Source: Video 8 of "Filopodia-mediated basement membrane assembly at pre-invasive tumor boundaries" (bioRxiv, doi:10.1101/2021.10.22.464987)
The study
The authors use human MCF10DCIS.com breast cancer cells, a model of ductal carcinoma in situ, in culture and as mouse xenografts. They ask what the filopodia-inducing motor protein MYO10 and cell protrusions do in cell migration, invasion and the matrix around tumours.

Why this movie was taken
It is a live companion to images of fixed spheroids. Single cells were seeded on Matrigel and grown for three days into spheroids with fluorescently labelled fibronectin (HiLyte 488) added to the medium; no drug or knockdown is mentioned. F-actin is shown, apparently by lifeact-mRFP. Spinning-disk confocal, 63x; images denoised with DecoNoising. Left column: F-actin; middle: fibronectin (both in a dark-red-to-bright heat scale); right: merge, fibronectin green, F-actin magenta. Top row: whole field; bottom row: the boxed region (ROI) magnified. The printed clock runs from 0 to 65 min, about 1 min per frame. No scale bar.

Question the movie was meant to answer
In a living spheroid, where is the added fibronectin relative to the cells and their actin, and how do both behave over time?

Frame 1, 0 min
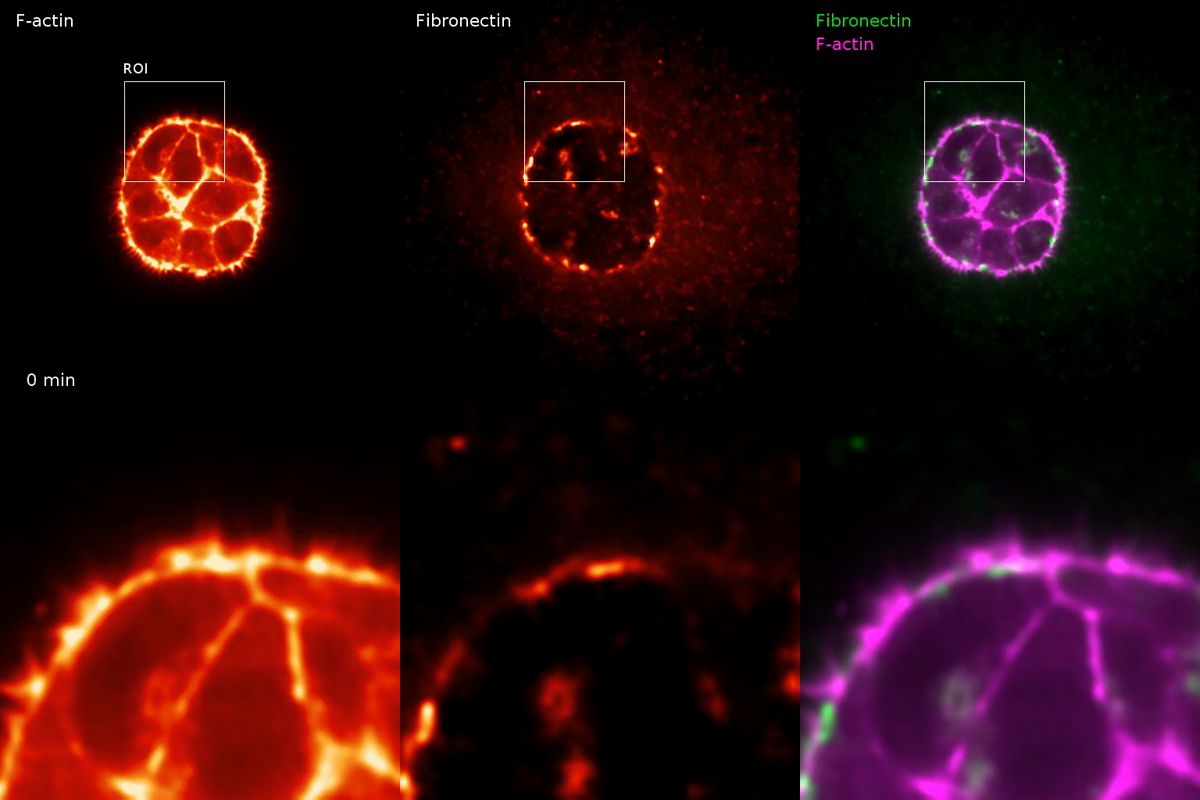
The spheroid is a compact ball of MCF10DCIS.com cells that has had three days to interact with the labelled fibronectin in its medium. Its cells press tightly together, with F-actin marking their shared borders and meeting in a dense central junction. The outer cells form a continuous, actin-rich cortex against the gel, studded with short, filopodia-like spikes.

In other cells, soluble fibronectin binds integrins, mainly α5β1, and actomyosin tension unfolds it so that it assembles into fibrils. MYO10 was long thought to carry integrins to filopodium tips; later work finds that it is needed to activate integrins there, but not to transport them (PMC8456781). Either way, surface protrusions could help cells to capture or organise matrix. This movie asks whether the fibronectin stays put while the actin beside it moves.

Fibronectin is already concentrated at the spheroid surface, in bright, discontinuous patches along the actin rim, well above the haze and specks in the surrounding gel. The patches lie along the cortex and the bases of the spikes, while many spikes reach beyond them. Cells have therefore probably gathered fibronectin locally, though one frame cannot show how. Some also appears inside the spheroid, including a ring-like structure with faint F-actin near a cell border. Because only added fibronectin is labelled, this material came from outside, probably by endocytosis, although trapping between cells is possible.

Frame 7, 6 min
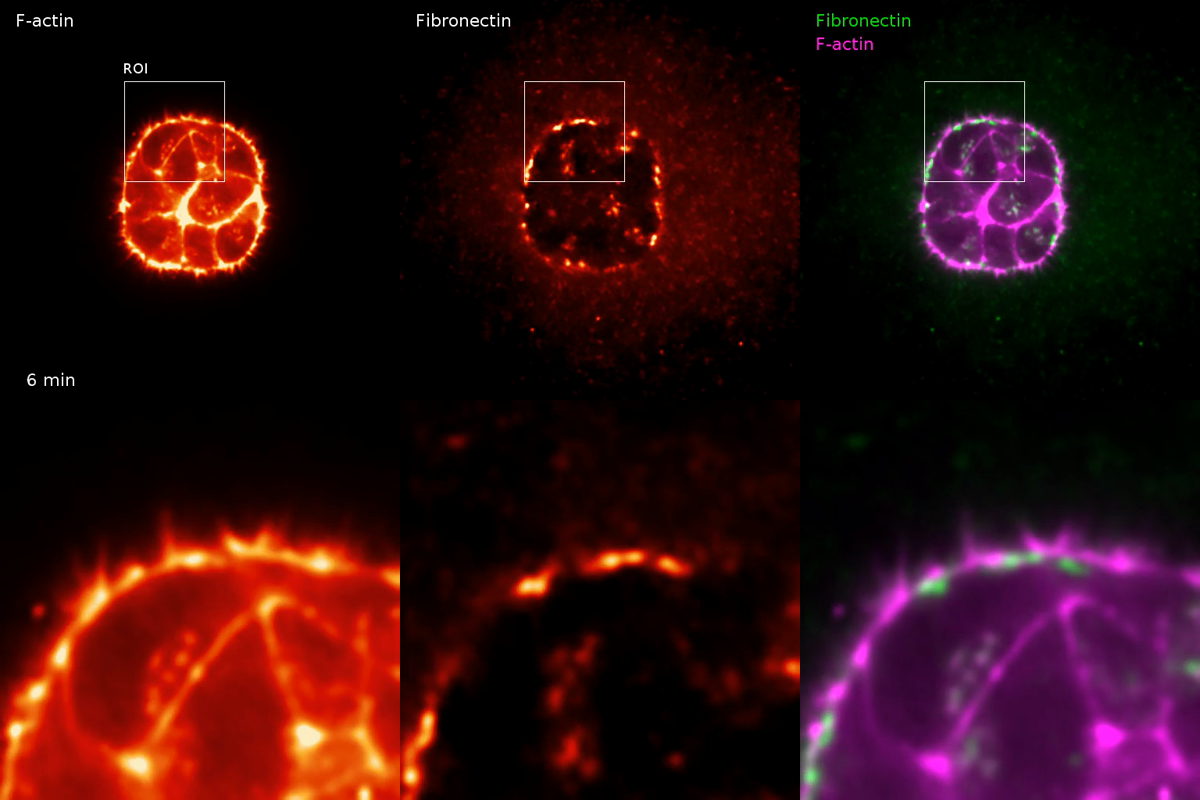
The cells shift inside the spheroid while the fibronectin at its surface largely stays put. Within six minutes the actin-rich borders bend and slide: the border that met the outer cortex near the top now ends beneath it, and the central junction has been reshaped. The main fibronectin patches keep their places along the rim, and the upper ones become brighter and longer. They are therefore probably anchored to gel or assembled matrix, with cells moving against them. The section is also shifting in depth, however: fibronectin specks in the gel fade out or come into focus without moving sideways. Some of the brightening and the new border outlines could come from that. The spikes change from minute to minute, so actin turns over faster than the fibronectin beside it.

Inside the cell, the ring-like structure gives way to a cluster of separate puncta, which favours endocytic vesicles over fibronectin trapped between cells. The same puncta show in the F-actin channel; this could be vesicle-associated actin or lifeact-mRFP persisting in lysosomes. Fibronectin bleed-through is unlikely, because surface patches twice as bright in fibronectin do not reliably carry more F-actin signal than the puncta.

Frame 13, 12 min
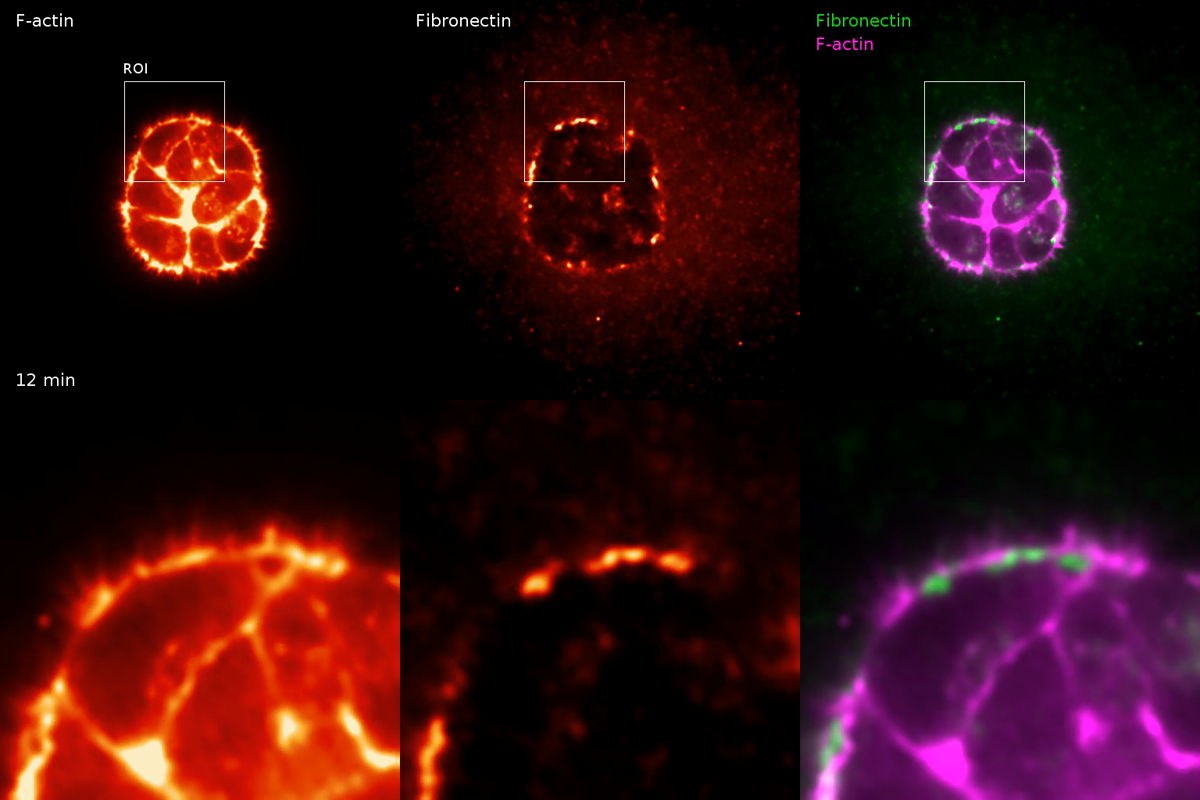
The cells keep remodelling their contacts beneath a fibronectin layer that hardly moves. The curved border at the left of the upper cell straightens between a thickening inner junction and the outer cortex, which becomes slightly notched where they meet. Later, the peaked border beneath the top of the spheroid gains an actin-rich, forked link to the cortex. Straight borders and a notch suggest actomyosin tension along the contacts, although cells moving through the optical section could produce similar outlines.

The fibronectin patches above keep nearly the same spacing and shape, and their earlier brightening does not continue. Because contacts change beneath them while they stay in place, they are probably held by the surrounding matrix rather than carried with a particular cell's cortex. Spikes continue to change along the rim.

The internal puncta shift, disperse and dim within minutes, in keeping with mobile endocytic vesicles. Their dimming need not mean degradation, since vesicles can simply leave the focal plane.

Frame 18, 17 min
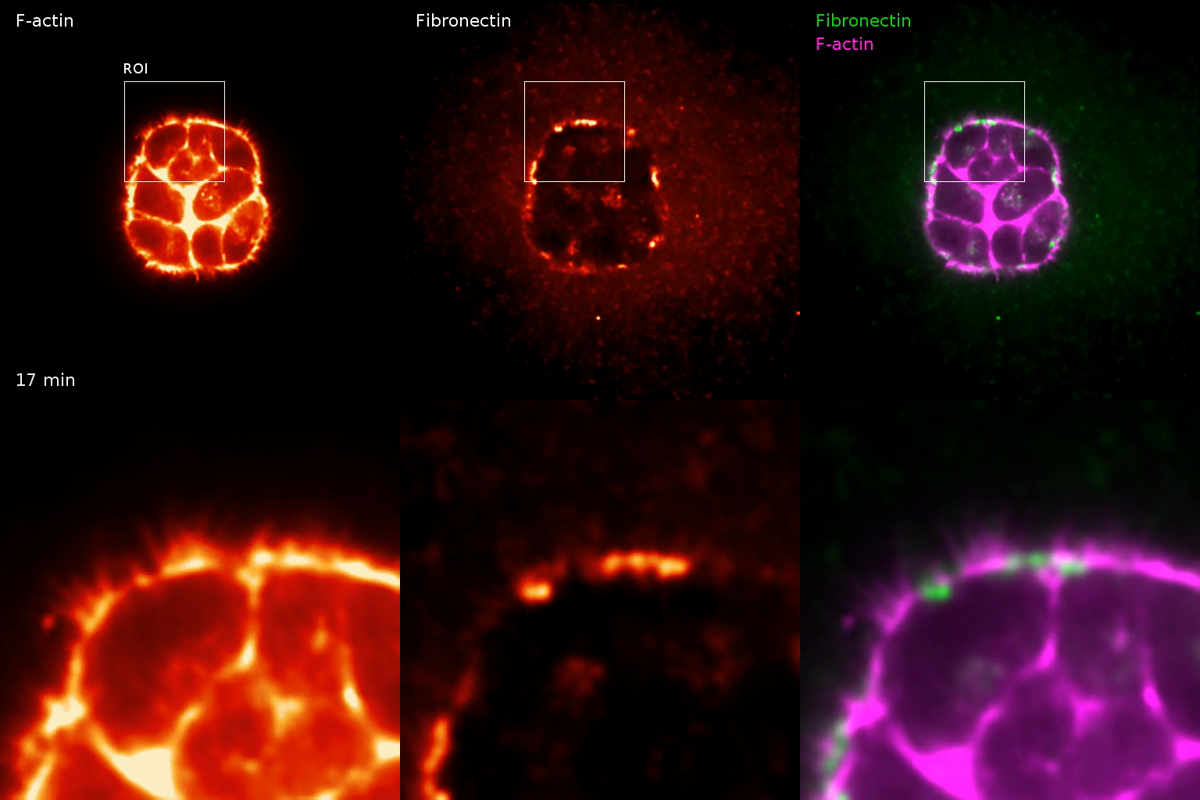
The wedge-shaped cell beneath the surface draws its tip inward while its two neighbours close over it. The forked link becomes a single border by about 14 min. That border then lengthens as the three-cell junction at its inner end moves deeper and the inner cell becomes blunter. This probably reflects actomyosin pulling along the contacts as the flanking cells extend their mutual adhesion, although movement through the focal plane could contribute.

The border's outer end also slides along the cortex, from one side of a fibronectin patch to the other, while the row of patches keeps nearly the same place and spacing. This strengthens the case that matrix, not one cell's contact, holds the fibronectin. Slender actin spikes become more prominent above the patches, with no detectable fibronectin extending along them.

A diffuse fibronectin cluster persists inside the upper left cell, while signal in the cell beside it comes and goes, so the internal pool has not simply been lost.

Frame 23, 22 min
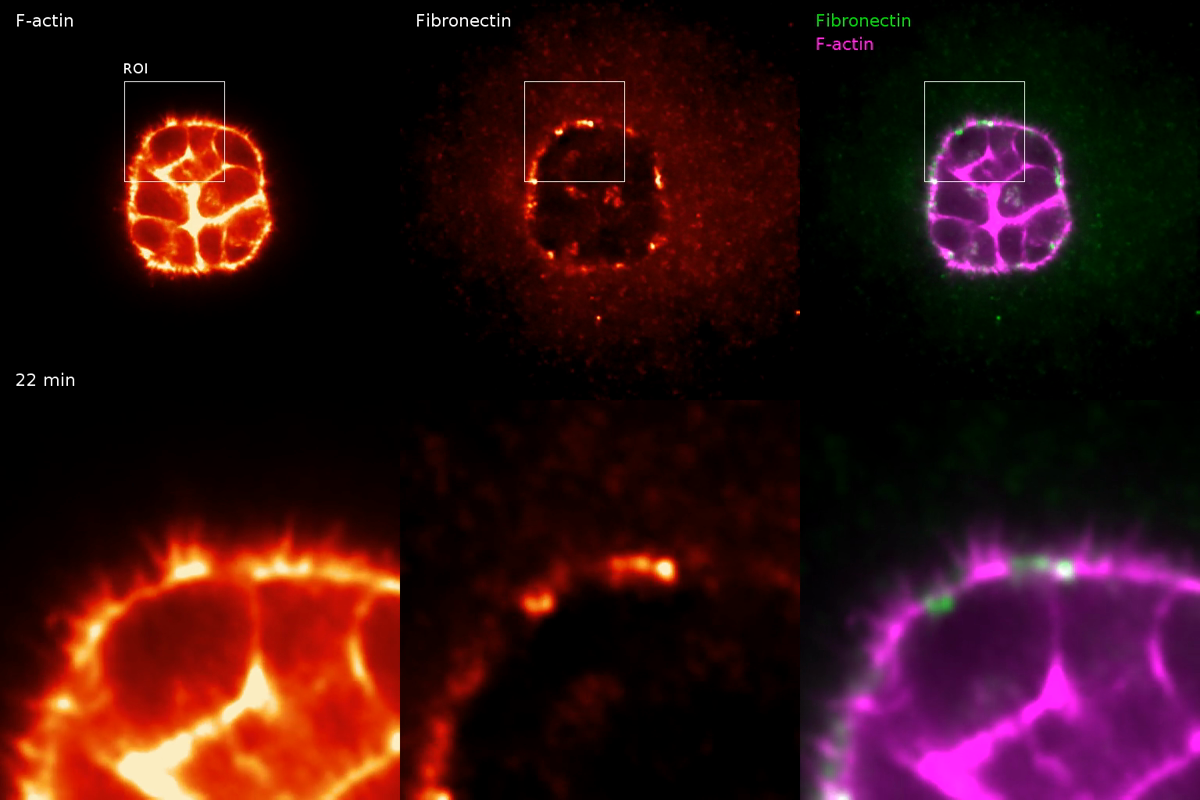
The contacts around the upper left cell are reorganised, and actin shifts from the outer border into a deeper junction. The three-cell junction moves further inward and thickens into a triangular, actin-rich node by about 19 min, while the border above it thins. A thick, straight actin band then links this node to the junction at lower left, whose connection to the outer cortex fades as the bright cortical node there shrinks. Actomyosin tension concentrated at the inner contacts would probably produce this, although the fading link may partly have left the optical section.

The fibronectin row stays with the surface rather than following the junction inward, which again argues against firm coupling to that contact. It is not inert, though. Its far patch brightens between 17 and 18 min, where cortical actin now overlaps it, the gap to the next patch closes, and the far end rounds into a compact spot by about 21-22 min. Local integrin-linked pulling could compact it, but the slow change in section depth could too.

Spikes keep changing above the row, still without detectable fibronectin along them, and a diffuse internal fibronectin cluster persists.

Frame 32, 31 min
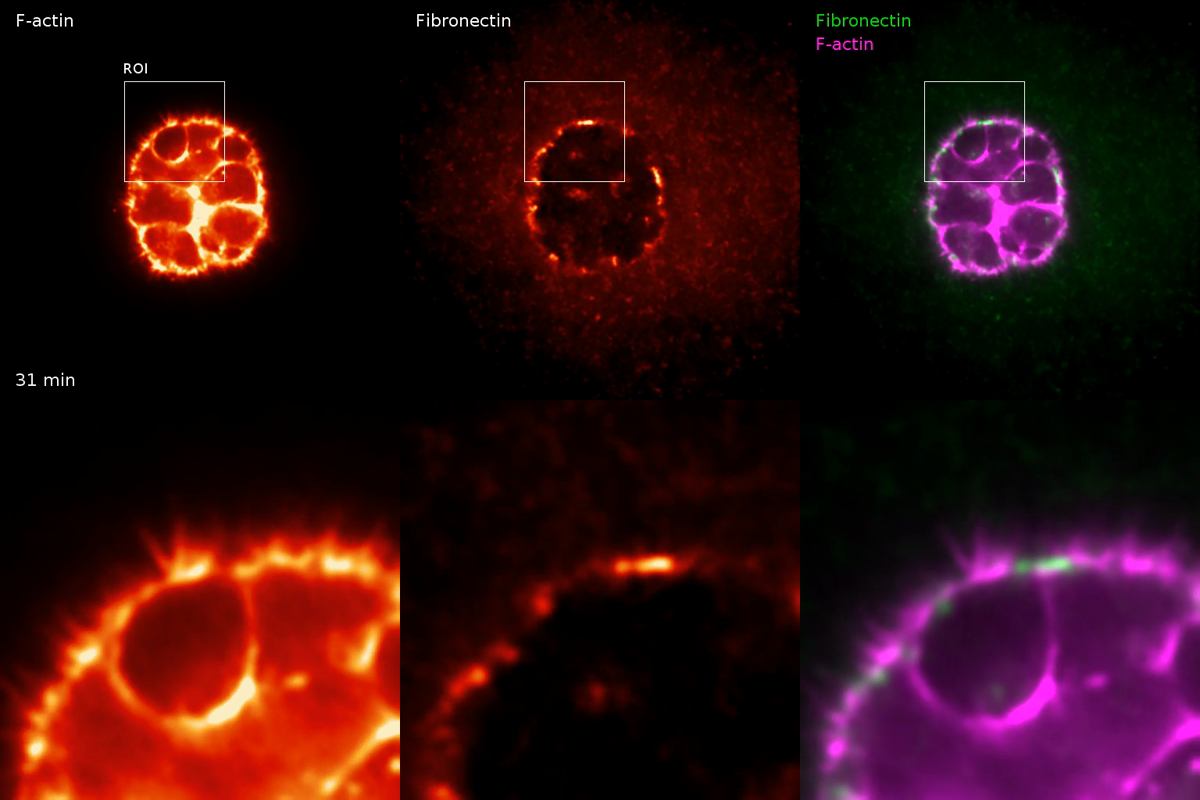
The upper left cell rounds up as its neighbours' contacts are remodelled. A thin actin border appears along its lower left side by about 24-25 min and arcs further in. The straight band then bows, its link to the lower left junction is lost, and the triangular node flattens into a crescent at the cell's inner pole. The cell probably shortens its contacts under cortical tension while a neighbour fills the space at lower left. Its shrinking outline could also mean the section now cuts nearer its cap: a gel speck sharp at 17 min has faded by 31 min without moving sideways, so the section depth has changed. Nothing here shows mitosis.

At the surface above this cell, the upper fibronectin row stays beside the same stretch of cortex, but its compact end spot spreads back into a streak within minutes, so that condensation was not lasting. The near end of the row fades, shortening it, and the neighbouring patch falls to about half its brightness while those along the left flank become clearer. This could be local rearrangement or the same depth change.

The internal fibronectin gathers into a streak, then puncta, staying inside the rounded cell near its inner pole. This further supports an endocytic pool.

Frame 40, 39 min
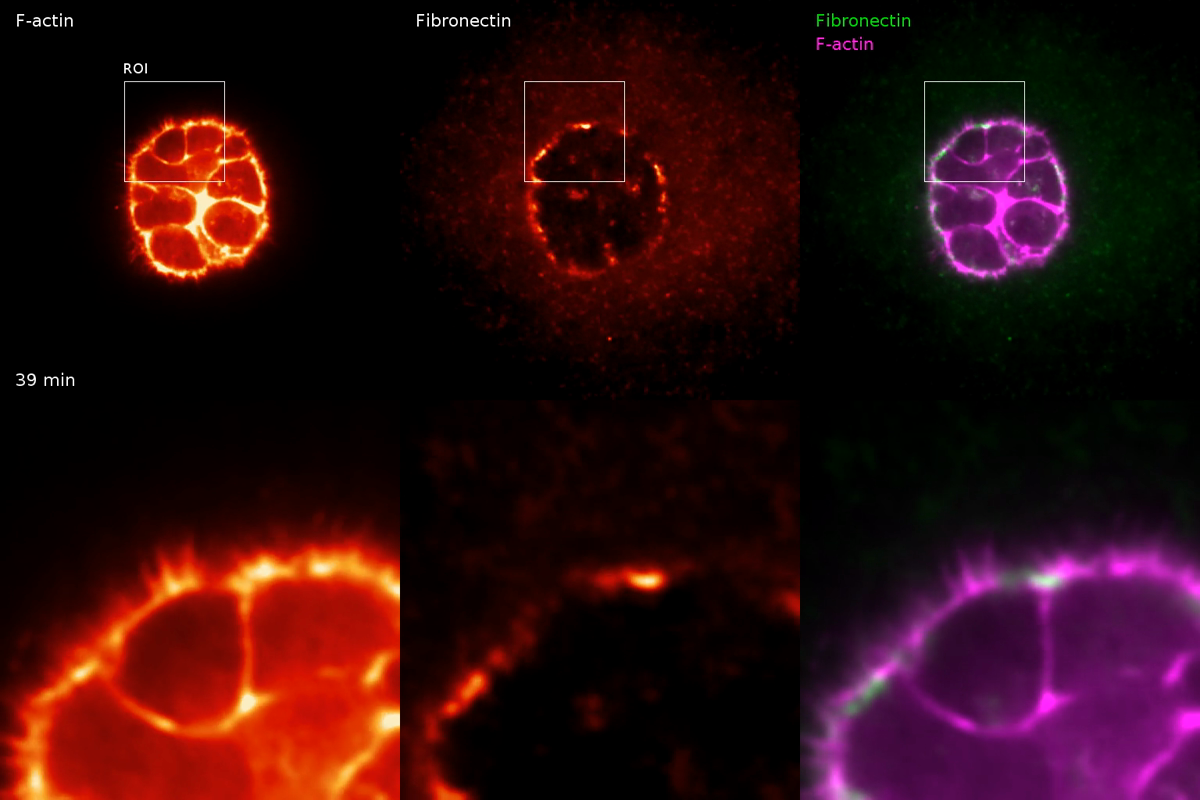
The upper left cell redistributes actin away from its inner pole while keeping much the same overall shape. The thick crescent there thins and shrinks to a compact three-cell junction by about 35-36 min. The border on its right straightens, and its left end draws to a corner against the cortex, so its outline is a little more angular but no less compact. This probably reflects contractile actomyosin relaxing at the inner pole while tension along the contacts pulls the corners out. The cell's outline shrinks by about 5%, and a slow change in section depth could contribute to all of this.

Actin builds up where the straight border meets the cortex, and at 38-39 min the fibronectin row concentrates there into a bright spot with a fainter tail. Integrin-linked pulling could couple the two, but one coincidence cannot establish that, and a focal shift could brighten both. The row also moves slightly inward as the surface beneath it flattens, although the spheroid as a whole does not shift that way. The fibronectin therefore follows local surface deformation and is not rigidly fixed.

Spikes keep changing, and dim fibronectin puncta persist inside the cell.

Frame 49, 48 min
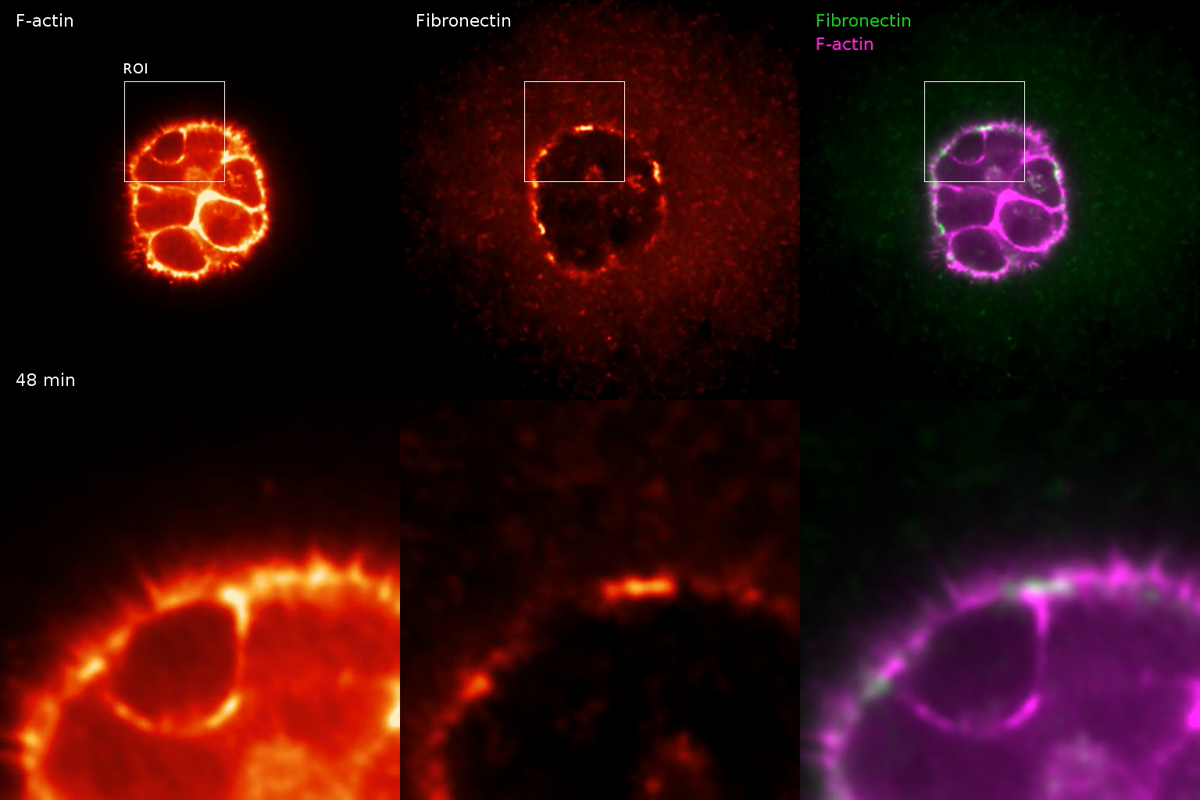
The upper left cell moves its actin from the inner pole toward the surface. The three-cell junction at its base persists to about 46 min, then thins and flattens as the cell rounds slightly. Meanwhile, the outer end of its right-hand border builds a wedge of actin against the cortex by about 42-44 min. This suggests contractile actin shifting along the contact. The cell's outline also shrinks by about a tenth, so a section nearer its cap could be weakening the inner border.

The fibronectin above that wedge does not stay condensed. The bright spot spreads into beads within minutes and then into a fairly even streak, while actin at the junction remains strong. This weakens the idea that junctional actin drives the condensation. The row itself keeps its place, and spikes still change without detectable fibronectin along them.

Inside the upper left cell the fibronectin puncta fade, but from about 41 min a cluster becomes clear in a deeper cell and brightens, again overlapping diffuse F-actin signal. It probably marks an endocytic pool entering the section.

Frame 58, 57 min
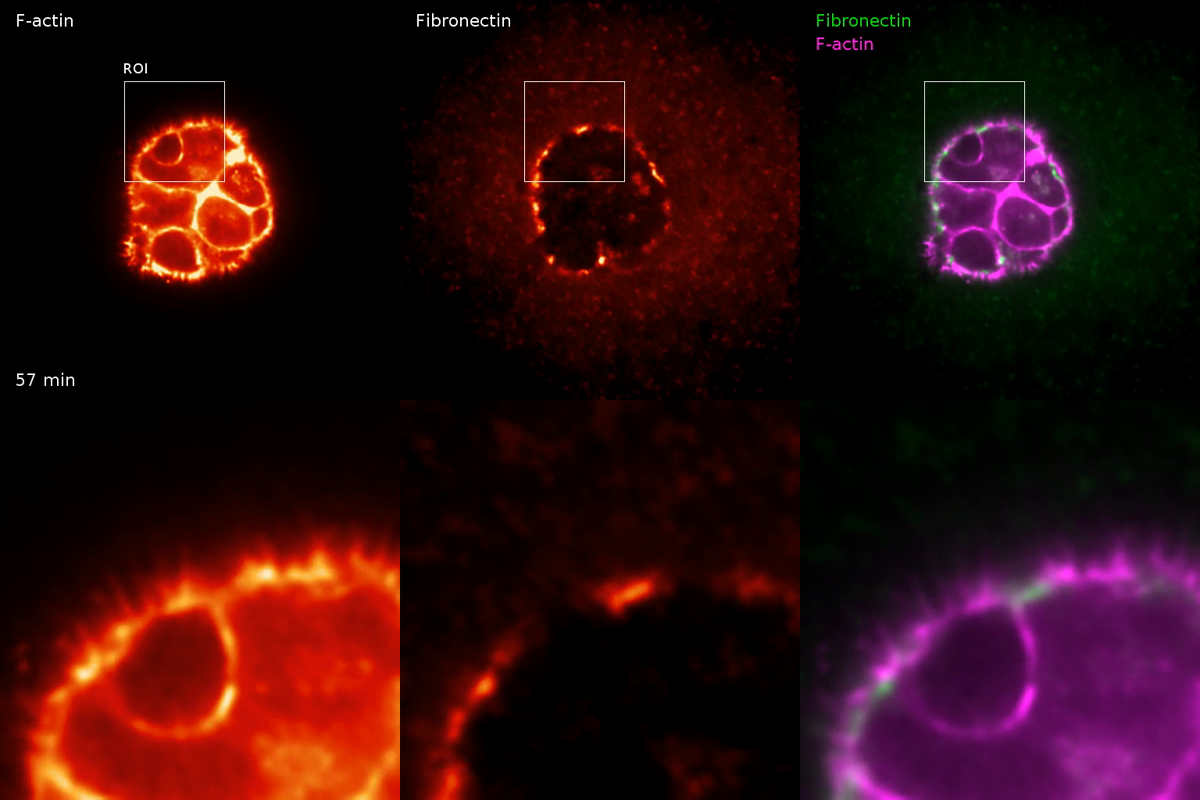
The upper left cell loosens its actin-rich attachment zone at the surface while staying rounded. The wedge of actin at the outer end of its right-hand border thins from about 50 min and is nearly gone by 57 min, leaving a bright stretch deeper along the same border. Contractile actin is probably redistributing along the contact again, although the cell's outline shrinks by a further tenth or so, as a section nearing its cap would show. Elsewhere, a thick actin node builds at the outer junction of the upper right cells. At the lower surface, tufts of actin spikes become prominent on both sides of one cell, and a bright fibronectin focus appears in the cleft beside it.

The fibronectin row outlasts the wedge, so it does not need that actin to stay in place. It slowly dims, shortens and tilts to about 25° as the cortex beneath dips between neighbouring cells, suggesting a deformable layer that follows the surface. Beads on the left flank become more distinct, through rearrangement or depth change. Short spikes still extend beyond the fibronectin.

In the deeper cell, the fibronectin cluster dims modestly while its F-actin-channel signal persists. Vesicle-associated actin or lifeact-mRFP held in lysosomes fits this better than bleed-through.

